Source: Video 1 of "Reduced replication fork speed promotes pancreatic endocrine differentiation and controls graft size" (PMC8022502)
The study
The authors differentiate human pluripotent stem cells into insulin-producing cells in culture, expose the pancreatic progenitors to compounds that interfere with DNA replication or the cell cycle, mainly the DNA polymerase inhibitor aphidicolin (APH), and test differentiation, growth and function.

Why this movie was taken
It is one of six live-imaging movies (Videos 1-6) comparing progenitor clusters with and without APH, followed from day 15 of differentiation, the day APH was added. The caption and the printed labels do not say whether this one is a control or an APH-treated culture. The cells are most likely the MEL1 human embryonic stem cell line carrying a GFP reporter for insulin; green reports insulin-GFP expression. Single panel, single-channel image shown in green, 20x (printed), position "Beacon 4 of 6". The printed clock runs from 00:00:16 at interval 1 to 102:30:02 at interval 206 of 217, about 30 min per interval. No scale bar.

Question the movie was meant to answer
Does insulin-GFP signal change in the progenitor clusters over time, and if so when and where?

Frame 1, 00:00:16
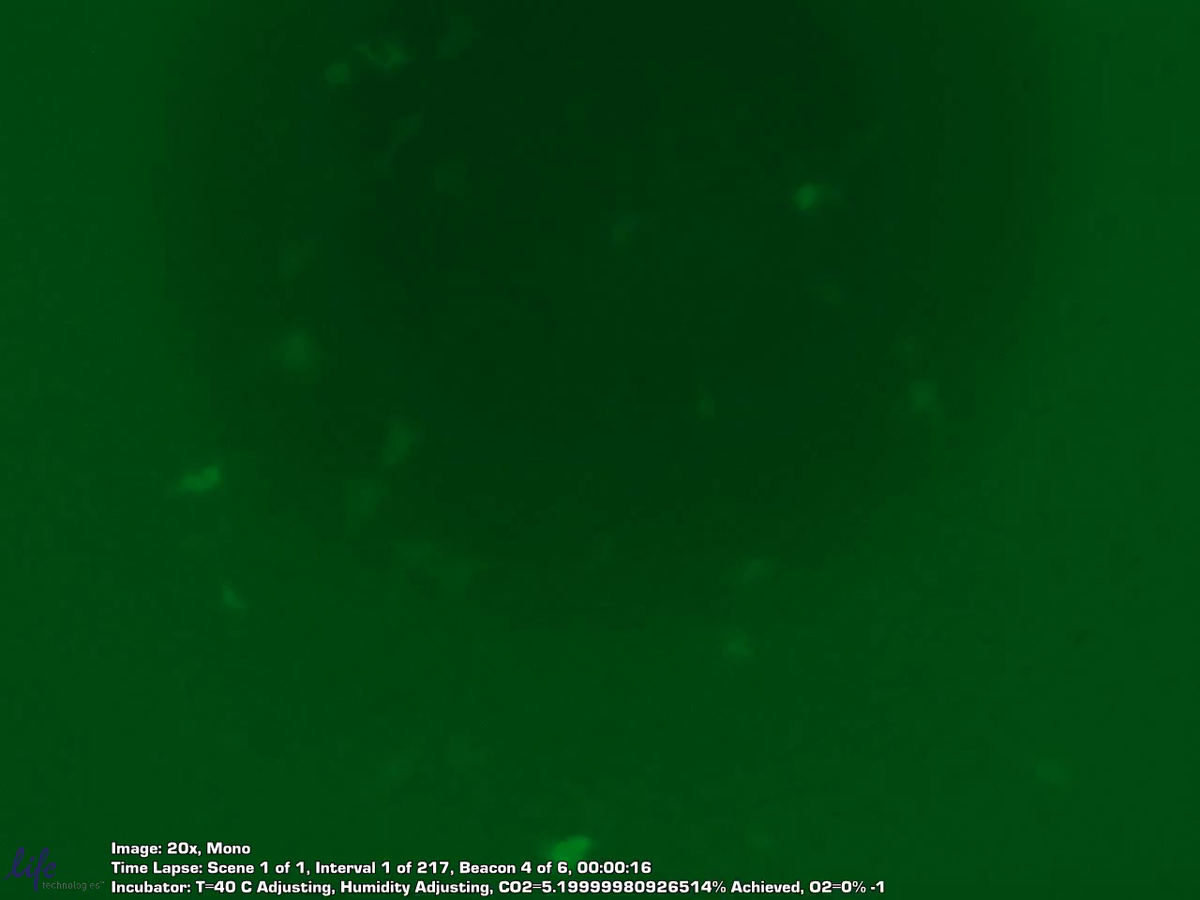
Pancreatic progenitors derived from human stem cells are being followed as they choose between dividing and becoming endocrine. In other work, progenitors carrying PDX1 and NKX6.1 divide until a pulse of NEUROG3 drives them out of the cell cycle and into endocrine fate; those that become beta-like cells then switch on the insulin gene. Here GFP reports that last step, so undifferentiated progenitors are invisible, and a cell lights up only some hours after its insulin promoter becomes active, once GFP has been made and matured. Aphidicolin blocks the replicative DNA polymerases and slows replication forks, so the study asks whether impeding S phase shifts this choice. Whether this culture received the drug is not stated.

At the start, commitment to insulin expression is rare. A few scattered, roughly cell-sized spots carry insulin-GFP, most of them faint and a handful brighter, both over a broad dark area and around it. That dark area is round and smooth-edged, and positive cells lie on both sides of its border, so it is probably uneven background light and does not outline a progenitor cluster, though a thick cluster could contribute. The first positive cells are isolated, as expected if cells differentiate asynchronously. Some weak spots may be cells deeper in the tissue and out of focus, so dimness need not mean low expression.

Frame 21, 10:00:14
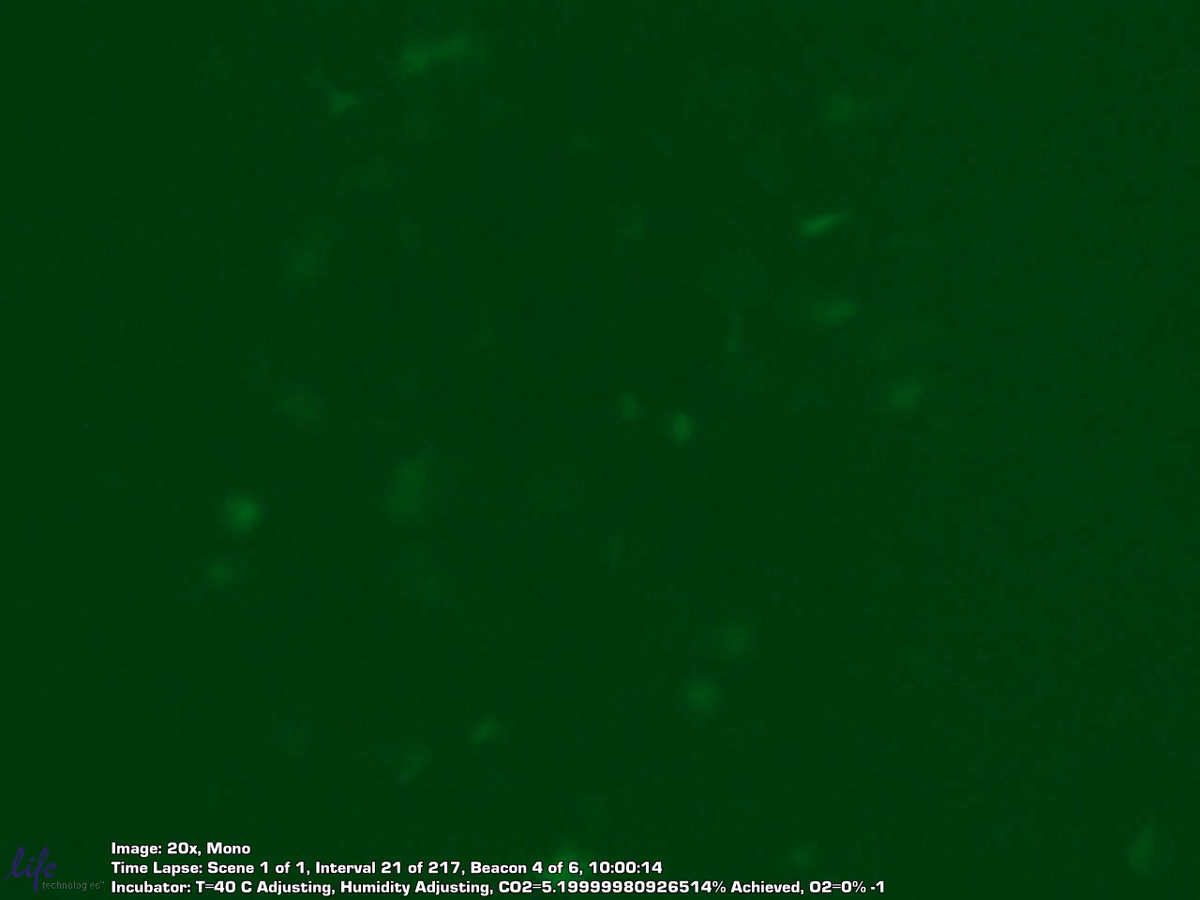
Insulin expression remains confined to scattered single cells, with no coordinated wave of activation in these ten hours. Most of the cells lit at the start can be followed and keep roughly their neighbours, so the insulin-GFP state persists. A few cells become easier to see: one weakly positive cell in the central group brightens, a faint partner appears beside it, and a dim cell farther out strengthens gradually. This could be GFP accumulating after asynchronous promoter activation, but falling background and focus shifts would also reveal weak cells. The partner first appears already separated, so there is no evidence of division.

The positive cells are motile or deformable: one bright cell stretches from a compact to an elongated shape, while another, initially elongated, becomes rounder. Such remodelling could reflect movement among unlabelled neighbours.

The dark area shrinks and vanishes without matching displacement of these cells, which confirms that it was uneven background and not tissue.

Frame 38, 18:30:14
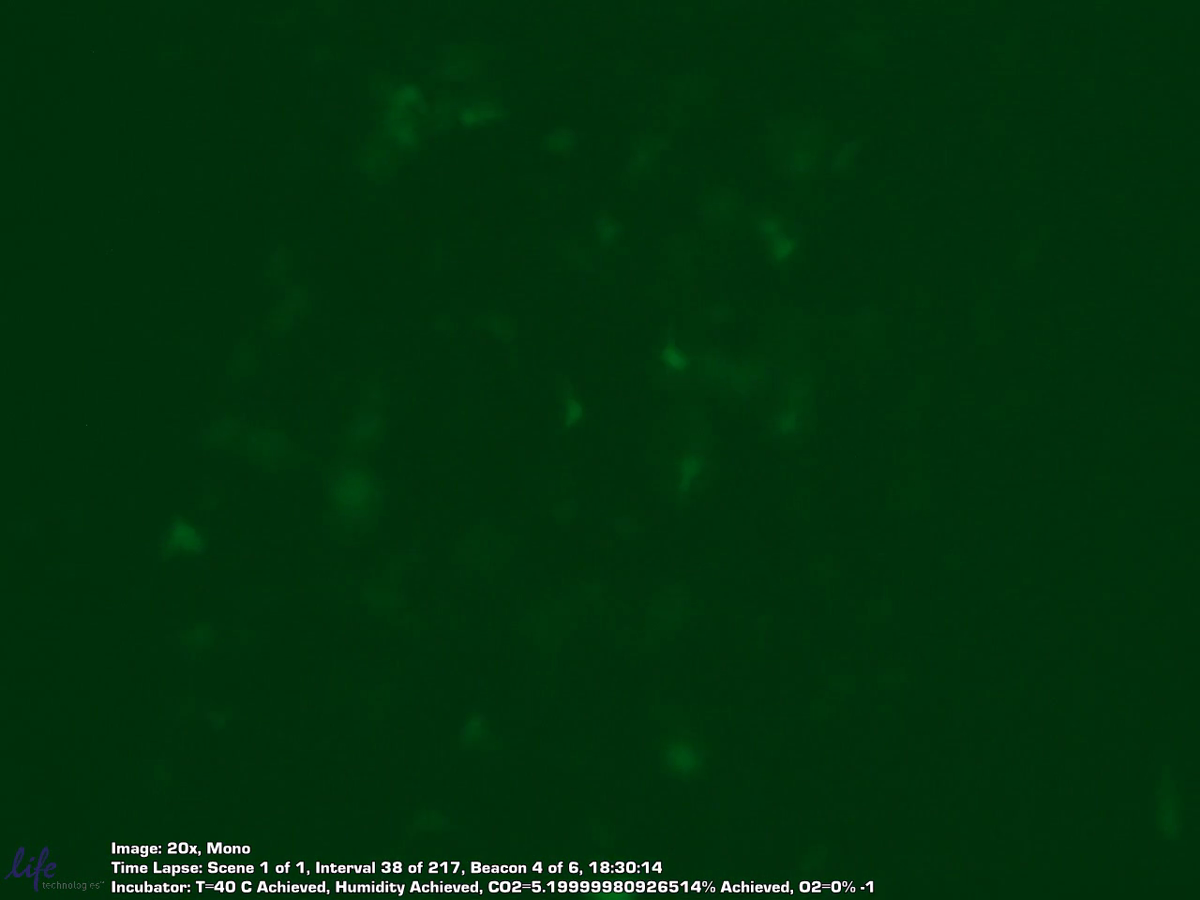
Insulin expression is probably spreading cell by cell, still without a synchronous wave. In the central group, a third cell that was barely detectable at 10 h becomes one of the sharper insulin-GFP-positive cells, while its two neighbours persist. More weak cells also emerge in the upper half, mostly after about 15 h. Delayed GFP accumulation in newly committed cells would explain this, but background falls and focus shifts, so not all need be new.

The cells also move together: most drift in a similar direction over several hours, and those on one flank travel farther than those opposite, so the group narrows slightly. This suggests they are embedded in a shared, mostly unlabelled tissue that is shifting and perhaps compacting. Local rearrangement adds to it, as the original central pair moves apart and both cells change shape, becoming angular or elongated. The strongest cells neither multiply visibly nor disappear as a group.

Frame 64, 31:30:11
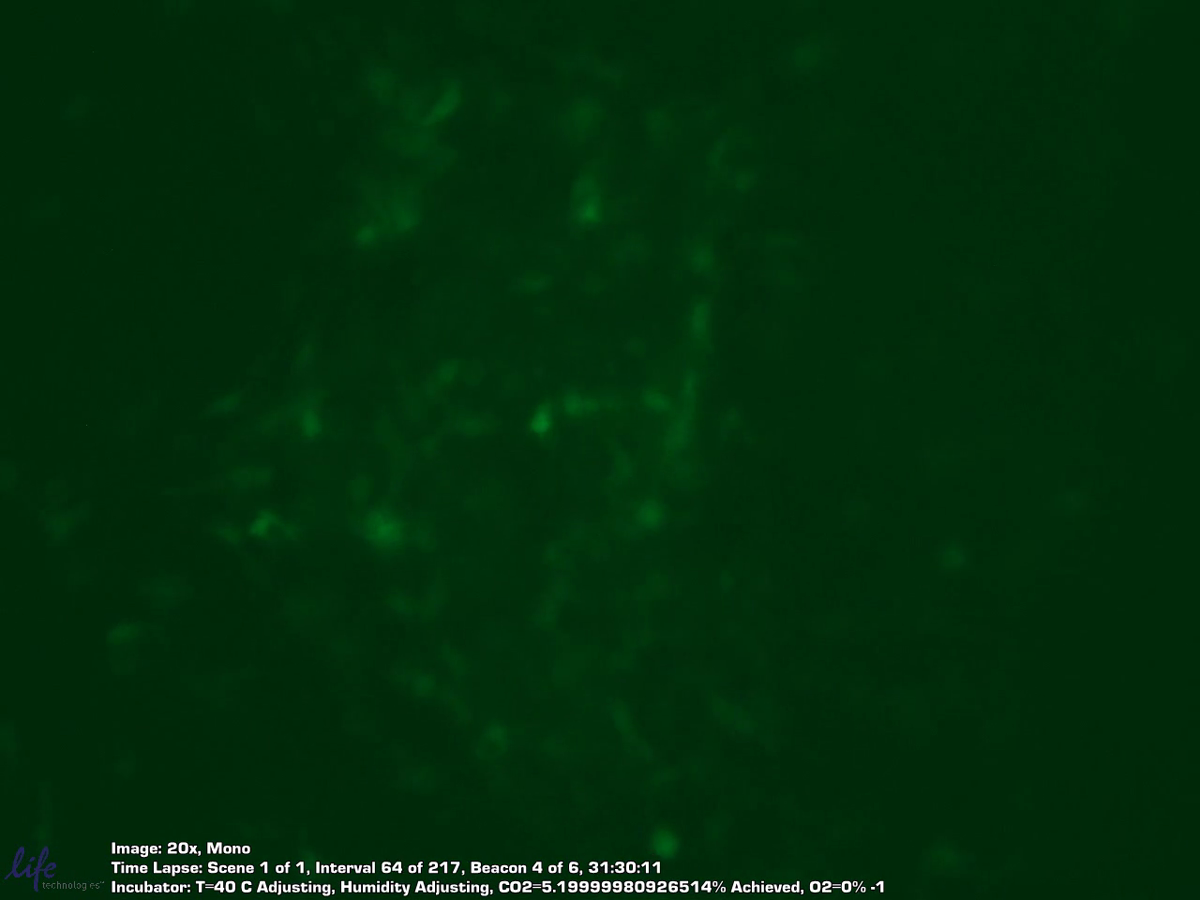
The tissue holding the insulin-GFP cells is contracting laterally, which strengthens the earlier hint of compaction. Cells on opposite flanks approach each other, and the two bright central cells, previously separating, close to a near-touching pair. Narrowing from both sides cannot be simple drift, though lower cells move outward, so the tissue may be reshaping rather than shrinking evenly. By 31 h, elongated cells line up along one flank, probably at a fold or retracting margin under tension. Actomyosin contraction and cell-cell adhesion could drive this, but neither is labelled.

Many more insulin-GFP cells also become visible, even in the formerly sparse lower half. Continued recruitment into the endocrine programme would fit, but much of this gain comes in one step: between 27 and 27.5 h every cell outline sharpens and the background drops together. A shift of focus best explains a change that abrupt and that widespread, because cells would not all switch on the insulin promoter in the same half hour. Crowding also raises local density without new differentiation. Individual cells brighten only modestly, and no division is resolved.

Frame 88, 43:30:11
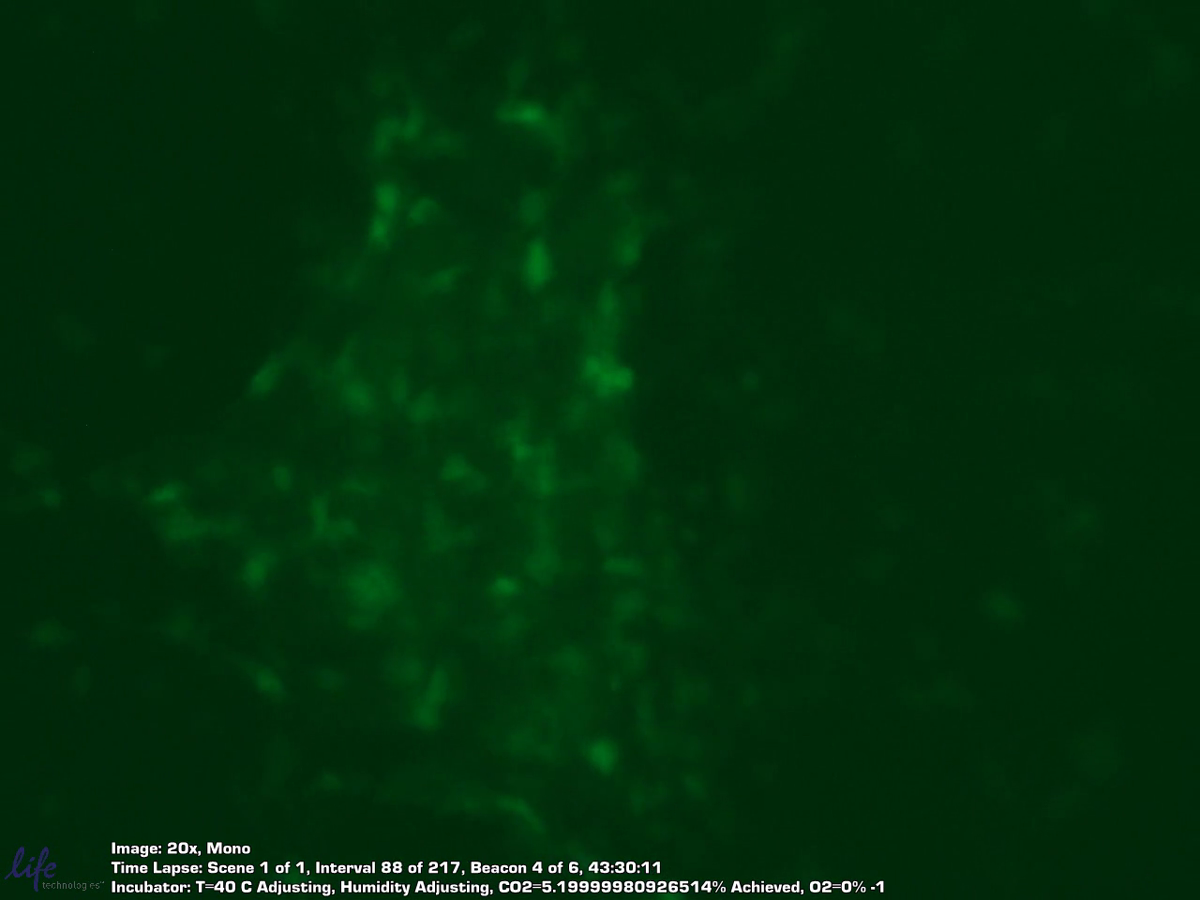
The tissue keeps condensing, and its insulin-GFP cells now form a denser population with recognisable borders. Most narrowing comes from one flank: its aligned cells move inward, ending with a bright cluster on the margin, while an isolated positive cell outside drifts the other way. The gap between them widens, so the margin is retracting relative to its surroundings. The opposite border becomes a smooth inward curve, the shape expected of a cohesive sheet under tension between attachment points, though the contractile machinery and anchors remain unseen.

Insulin-GFP also strengthens across the tissue, most clearly after about 39 h, including in the lower half. Several persistent cells look somewhat brighter, which fits GFP accumulation alongside further asynchronous commitment. Diffuse signal rises between them too, probably from positive cells stacked above or below focus as the tissue thickens. Compaction therefore contributes to the gain, and newly positive cells cannot be counted securely. Cells keep changing shape and neighbours; no division is resolved.

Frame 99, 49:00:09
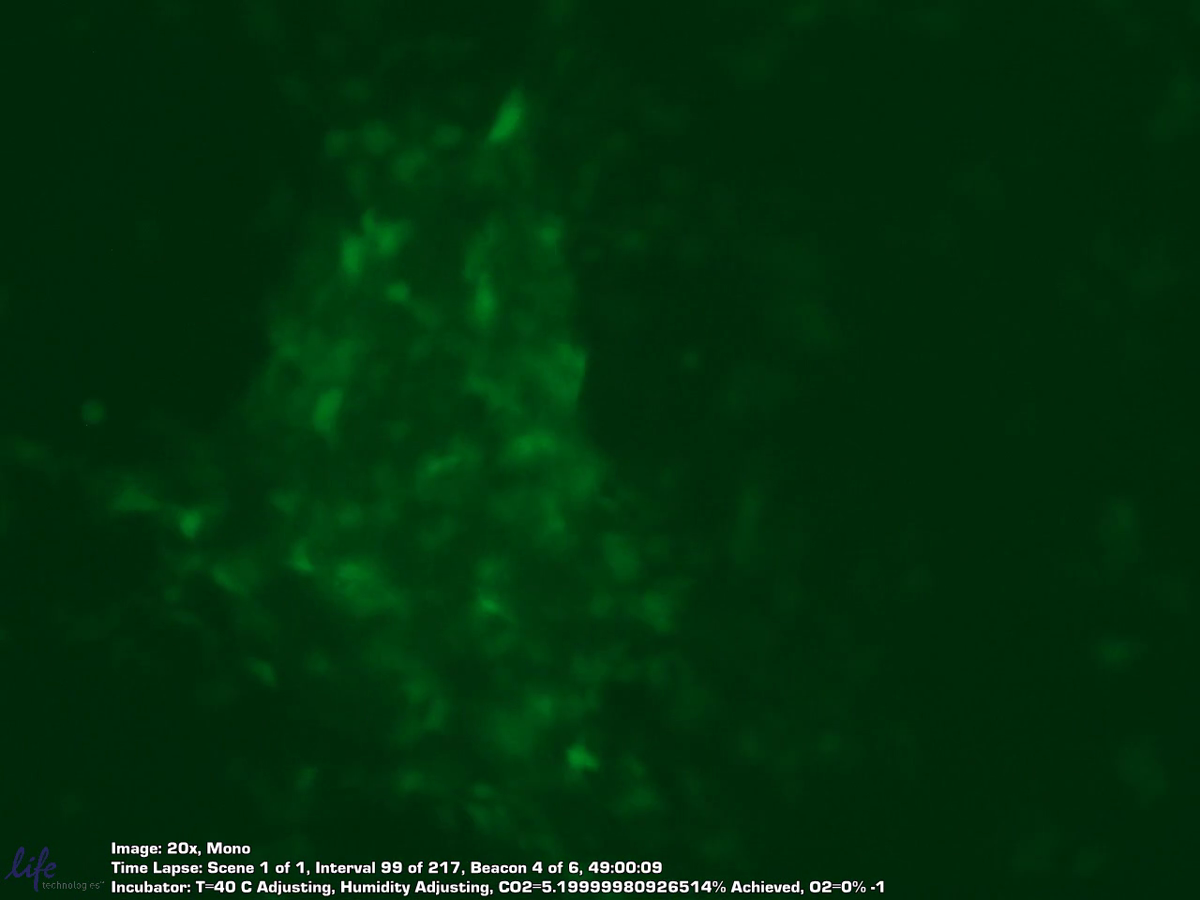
The insulin-GFP tissue keeps remodelling as a cohesive unit, but it now shifts sideways more than it shrinks. One margin retracts, and the upper positive cells move the same way and slightly downward, while the opposite border shifts outward. The isolated cell outside the retracting margin keeps moving away from it, by roughly five cell widths over this interval, so the gap goes on widening. That cell is therefore not being pulled in with the tissue; it probably migrates on its own or belongs to neighbouring tissue drawing the other way.

The bright cluster at this margin stretches after about 45 h, then loses its compact form. At about 46.5–48 h a positive cell projects from the edge on a thin stalk, but by 49 h the border is smooth and taut. The cell probably retracted or was drawn in, though loss of focus could hide it.

Diffuse insulin-GFP rises inside the tissue, while the cells that can be followed brighten little. Total signal across the field grows by about a fifth, which crowding alone would not produce, so cells are probably still making GFP. Whether existing cells accumulate it or new cells commit cannot be told. No division is resolved.

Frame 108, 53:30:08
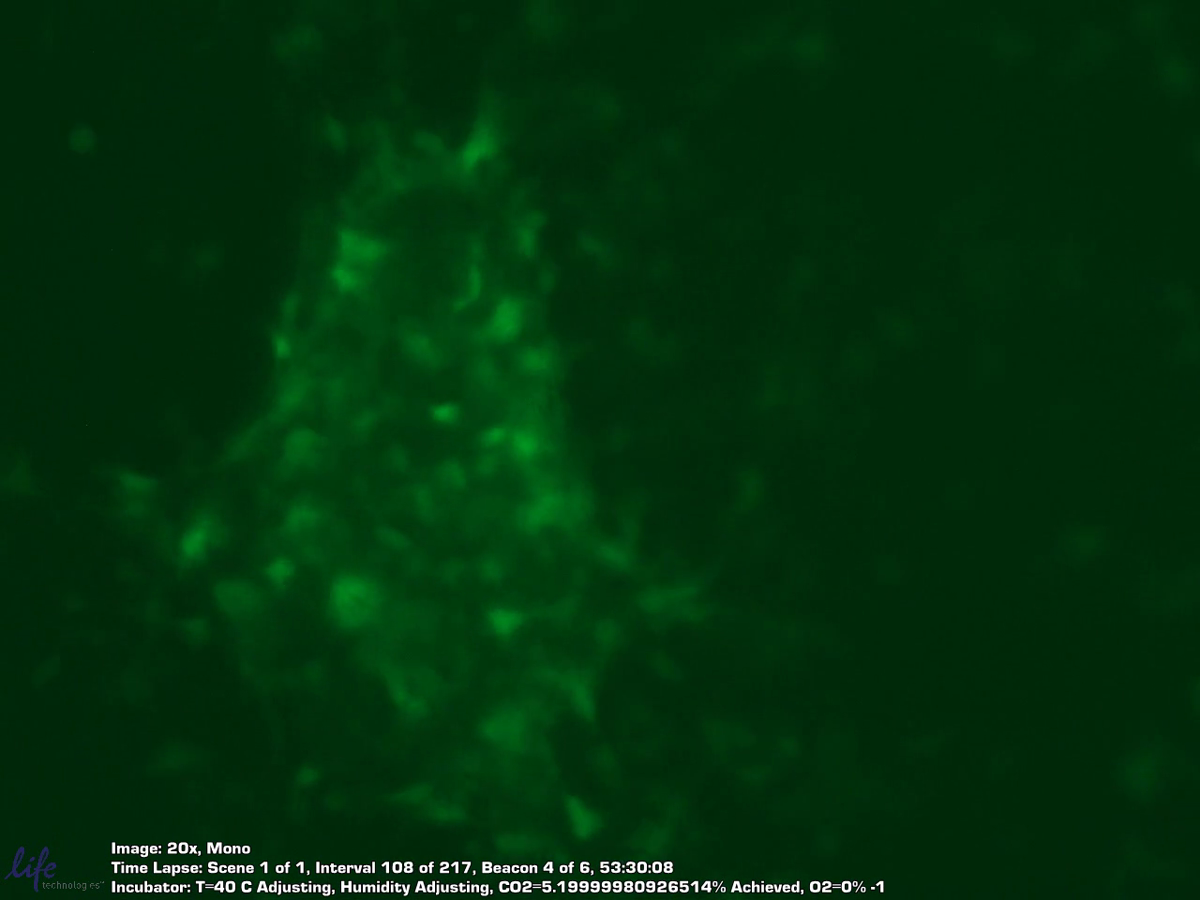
The insulin-GFP tissue narrows again, and its outline becomes that of a sheet held at a few points. At mid-height one margin moves inward and straightens, with a pointed tip at about 50–50.5 h flattening into it afterwards. The opposite margin draws into a smooth inward curve running down to positive cells that hardly move, which probably sit near an attachment point. Upper cells move downward, but so do the lowest ones, so the tissue is narrowing without clearly shortening. This fits cell-generated contraction against uneven adhesion; neither is labelled.

Inside, some stretched cells give way by about 52–53 h to compact, sharply bright ones, notably along the retracting flank. Rounding concentrates GFP within each outline, and crowding or better focus would add to this. These spots sharpen within an hour or two, so they are weak evidence for new commitment. Total insulin-GFP across the field nevertheless rises by nearly a fifth, which rounding and crowding alone would not give, so GFP production probably continues. Many insulin-GFP cells persist through the remodelling, and no division is resolved.

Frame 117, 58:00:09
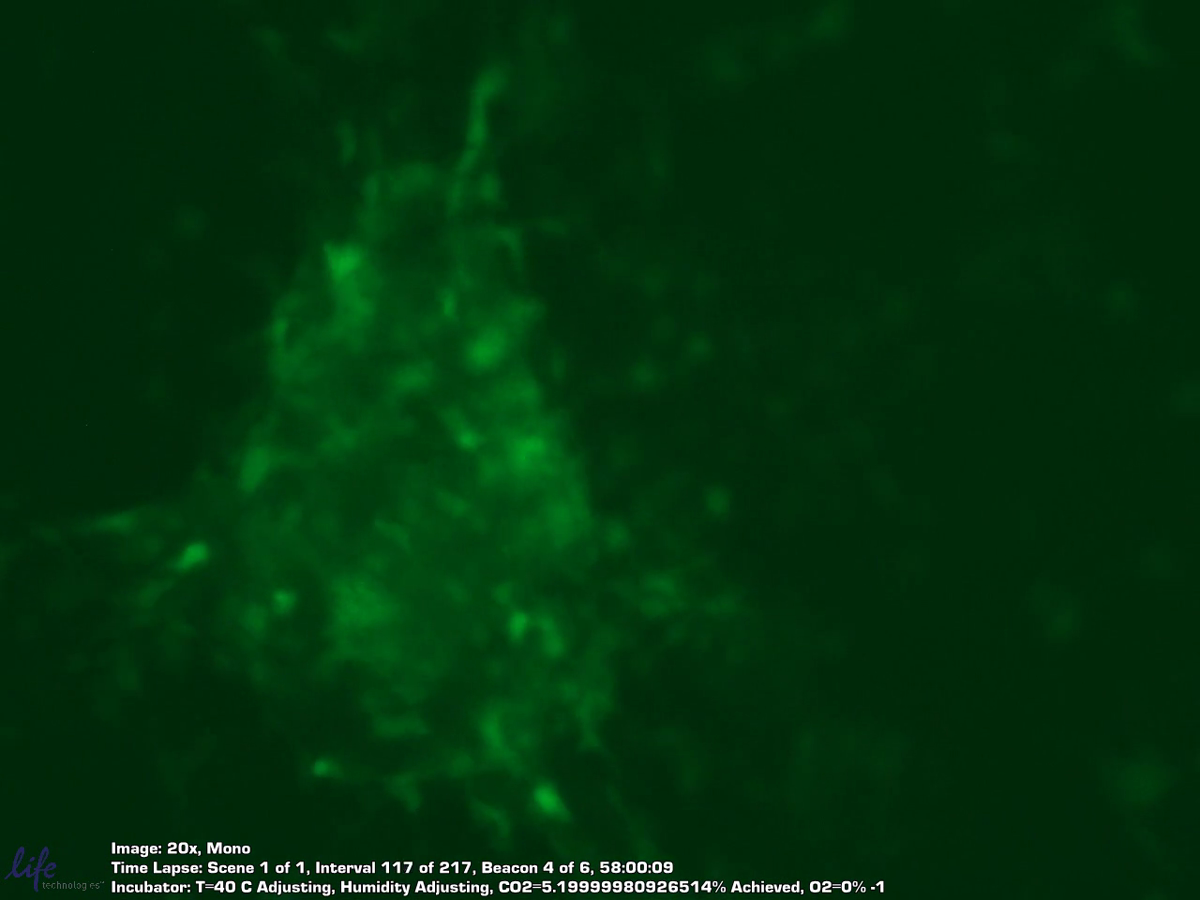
The insulin-GFP tissue now begins to shorten as well as narrow: its upper cells move down while the lowest bright cells, which had been moving outward, draw up and in. As it pulls together, its outlying attachments stretch. At the top, a positive cell rounds up at about 54.5–56 h just outside the border, then by 57 h becomes a long, thin strand still reaching the retracting tissue, probably because its far end stays anchored. On the lower flank, cells outside the margin hold position and line up pointing away from the tissue, while the strip joining them to it fades, suggesting that link is thinning or giving way.

Inside, the sharp central cell is most compact at 54 h, elongates by 55 h and loses its bright outline, so such rounding is reversible and not a sign of new commitment. Diffuse GFP rises in the lower half, where cells crowd and overlap, but the field's total insulin-GFP also grows by nearly a quarter, so GFP is probably accumulating as well as being concentrated. One lower cell gains a close positive neighbour at 58 h, but neither division nor recruitment can be established.

